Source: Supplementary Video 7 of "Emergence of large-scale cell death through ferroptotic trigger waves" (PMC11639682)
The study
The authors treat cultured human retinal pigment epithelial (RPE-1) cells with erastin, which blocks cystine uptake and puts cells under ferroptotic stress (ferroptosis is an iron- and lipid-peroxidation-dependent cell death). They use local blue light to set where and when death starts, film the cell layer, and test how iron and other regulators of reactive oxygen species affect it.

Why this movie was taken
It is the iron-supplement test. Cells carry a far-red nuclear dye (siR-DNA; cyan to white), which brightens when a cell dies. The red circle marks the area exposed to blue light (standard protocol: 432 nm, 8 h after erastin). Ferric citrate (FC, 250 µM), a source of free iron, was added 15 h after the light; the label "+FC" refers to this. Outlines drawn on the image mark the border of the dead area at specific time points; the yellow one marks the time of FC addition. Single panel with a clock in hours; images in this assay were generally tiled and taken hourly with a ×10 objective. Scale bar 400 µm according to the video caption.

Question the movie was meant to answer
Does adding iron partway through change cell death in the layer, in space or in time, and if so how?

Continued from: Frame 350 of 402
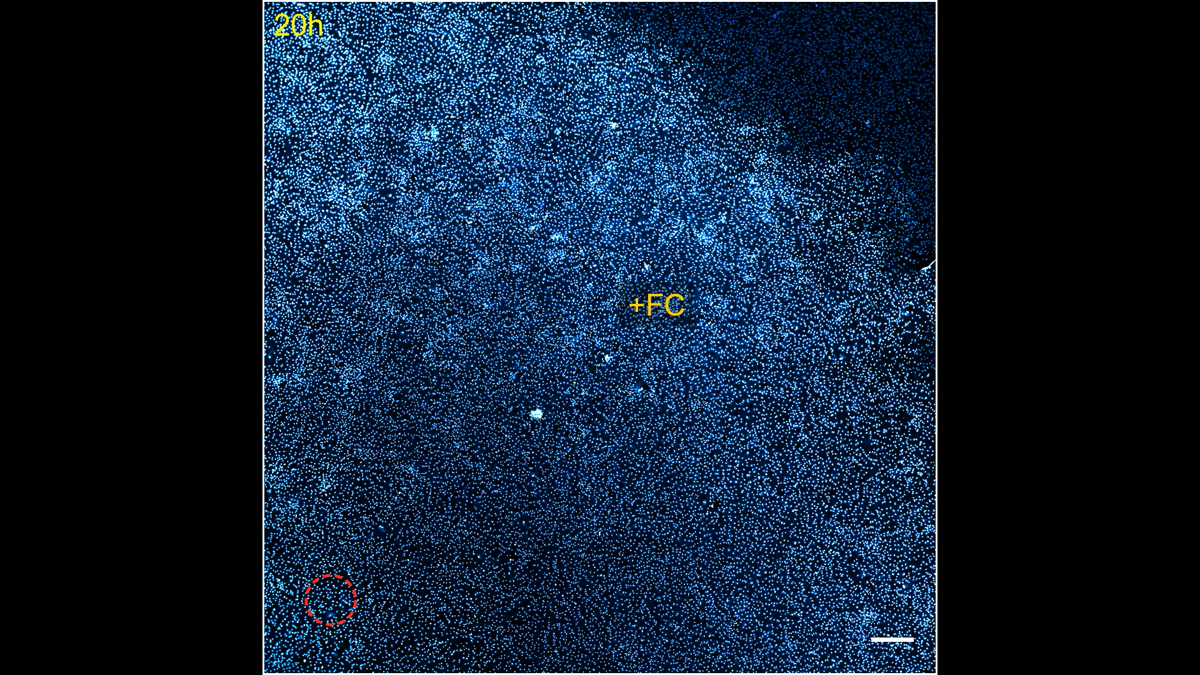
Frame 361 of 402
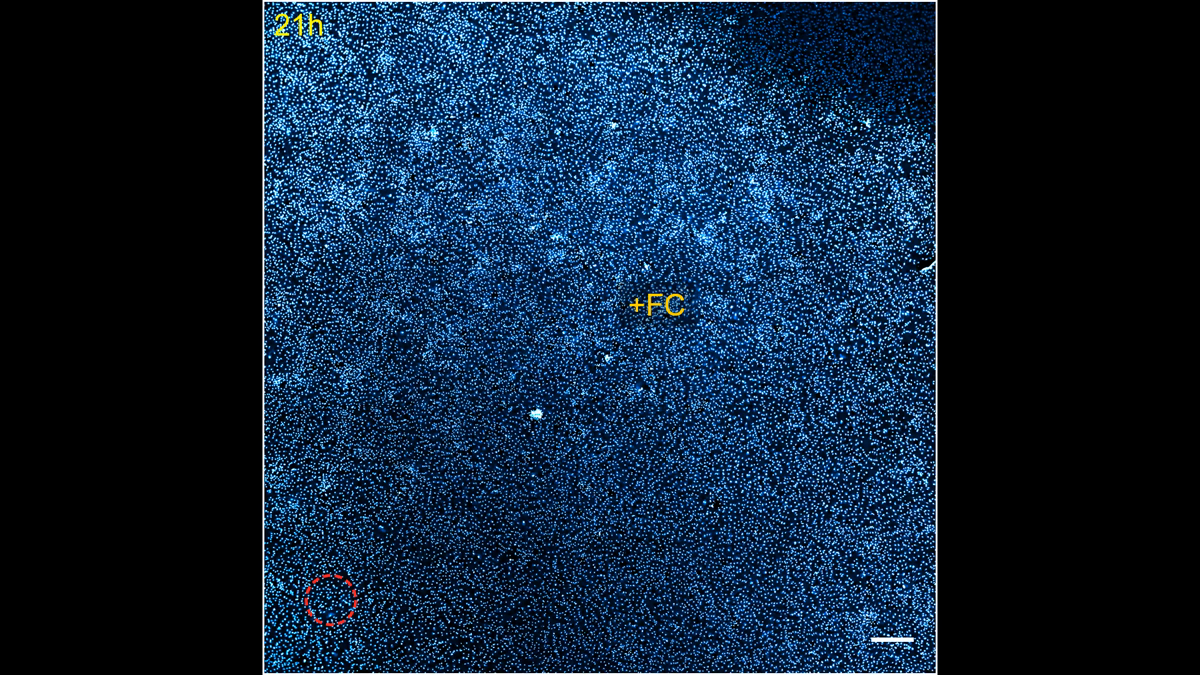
The iron-supplied death wave keeps its raised speed for a fifth hour. Between 20 h and 21 h, strong siR-DNA labelling moves roughly 400-600 µm perpendicular to most of the front, against 250-375 µm per hour before ferric citrate. Because it neither returns to the old pace nor clearly keeps accelerating, iron may have shifted the relay to a new, faster speed, perhaps by shortening the time each cell needs to reach runaway lipid peroxidation.

The largest change is beside the far flank, where cells faintly labelled at 20 h are now strongly labelled over a stretch of about 1 mm along the field edge. They were already failing, and dead neighbours lay on more than one side, so that length is not a front speed. It again supports the dim fringe as a stage before full labelling.

The last cells, in the corner opposite the light, brighten further but still fall clearly short of the dead nuclei behind the front. Even now, iron has not visibly killed them ahead of the wave, although they may be partly weakened.

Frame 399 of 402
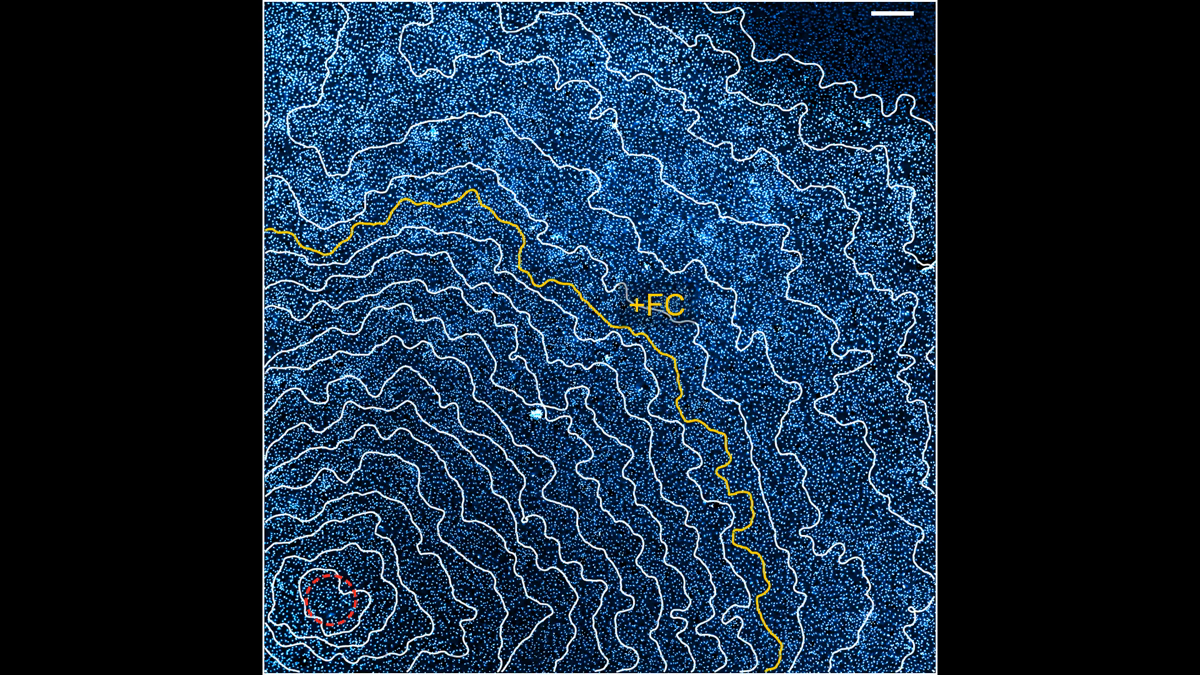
Added iron was followed by a faster relay of death without a change in its nature. No biological time passes here: the layer is held at 21 h and the authors' outlines of the dead area are laid over it, so the history can be read at once. Before ferric citrate, cells died in closely and fairly evenly spaced steps, about 270 µm each along the diagonal. Beyond the yellow outline, steps average about 500 µm. The first step stays narrow, about 250-360 µm, and later ones widen, fitting a lag before the iron takes effect.

In trigger waves generally, speed rises with the square root of reaction rate times carrier diffusion (PMC11237086), so a near doubling would need that product to rise almost fourfold. More redox-active iron probably speeds runaway lipid peroxidation, while the carrier between cells is not seen here.

The outlines stay nested, apart from the joining corner patch, and the opposite corner is not yet dead, so iron did not kill cells everywhere at once. Six outlines lie beyond the yellow one, which matches the dead border at 15 h, so addition fits 15 h rather than the 14 h label. In the study's layer without added iron (Supplementary Video 2) the late outlines stay about 350 µm apart, so acceleration with time alone is unlikely to explain the whole change.

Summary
Erastin starves RPE-1 cells of cystine, probably weakening their glutathione and GPX4 defence until iron-driven lipid peroxidation can run away. At 0 h the layer was almost all dim nuclei; by 1 h only the light-exposed nuclei had brightened, by roughly 40%, and by 2 h cells in and just around the patch were dead, as strong siR-DNA signal reports. Death then passed through untargeted cells as a continuous front, its leading points advancing about 250-375 µm per hour to 14 h with no steady slowing over 3.5-4 mm. This fits a trigger wave, in which each dying group renews an oxidative signal for its neighbours; the signal itself was not seen. Lagging pockets died late rather than surviving. Ferric citrate was added by the 15 h image. The front kept its old pace to 16 h, while a separate dead patch appeared at a far corner. From 16 to 21 h it advanced roughly 400-700 µm per hour along most of its length, leaving only the opposite corner not yet dead.

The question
Yes: adding iron partway through was followed by faster spread, while death stayed an ordered wave. Outlines average about 270 µm apart along the diagonal before the yellow one and about 500 µm beyond it (frame 399). The speed-up appears from 16 to 18 h and persists to 21 h (frames 328-361). Distant nuclei stayed far below the dead level until the front neared, so iron did not kill the layer all at once. The movie has no control of its own, but the study's other recordings help. Without added iron (Supplementary Video 2) the front quickened only gradually, from about 200 to 270-410 µm per hour by 18 h. When the iron chelator DFO was added instead (Supplementary Video 6), steps shrank to well under their earlier width. Iron supply therefore probably sets much of the speed, though a little of the rise may come with time. A citrate-only control is missing here, the corner patch complicates late fronts near it, and redox-active iron was not measured.

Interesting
First, the speed-up lagged addition by about an hour (frames 306-328). Iron uptake and conversion to redox-active iron may set this delay; iron might also act at cell surfaces, since DFO, mainly an extracellular chelator, blocked ferroptosis spread between cells in another system (PMC11947162). I am moderately sure of the lag, because imaging was hourly and the signal dipped when iron went in. Filming every few minutes with a labile-iron probe, with or without iron preloading, would test this.

Second, the front lagged locally for about an hour, then jumped (frames 240-262), and its gaps later filled. Cells probably differ in threshold or coupling. I am confident about the delay but not its cause. Mapping glutathione, labile iron and cell density before the wave could show which predicts it.

Third, a fringe of faintly labelled nuclei preceded full labelling, fading outward over more than a millimetre; its inner part filled within about an hour (frames 176, 251, 361). By 20-21 h the whole surviving corner had at least doubled in signal, but a late rise also occurs without added iron. The fringe may mark failing cells before membrane rupture. I am moderately sure; co-imaging a lipid-peroxidation sensor and an impermeant dye, then adding ferrostatin-1, would show whether fringe cells can still be rescued.

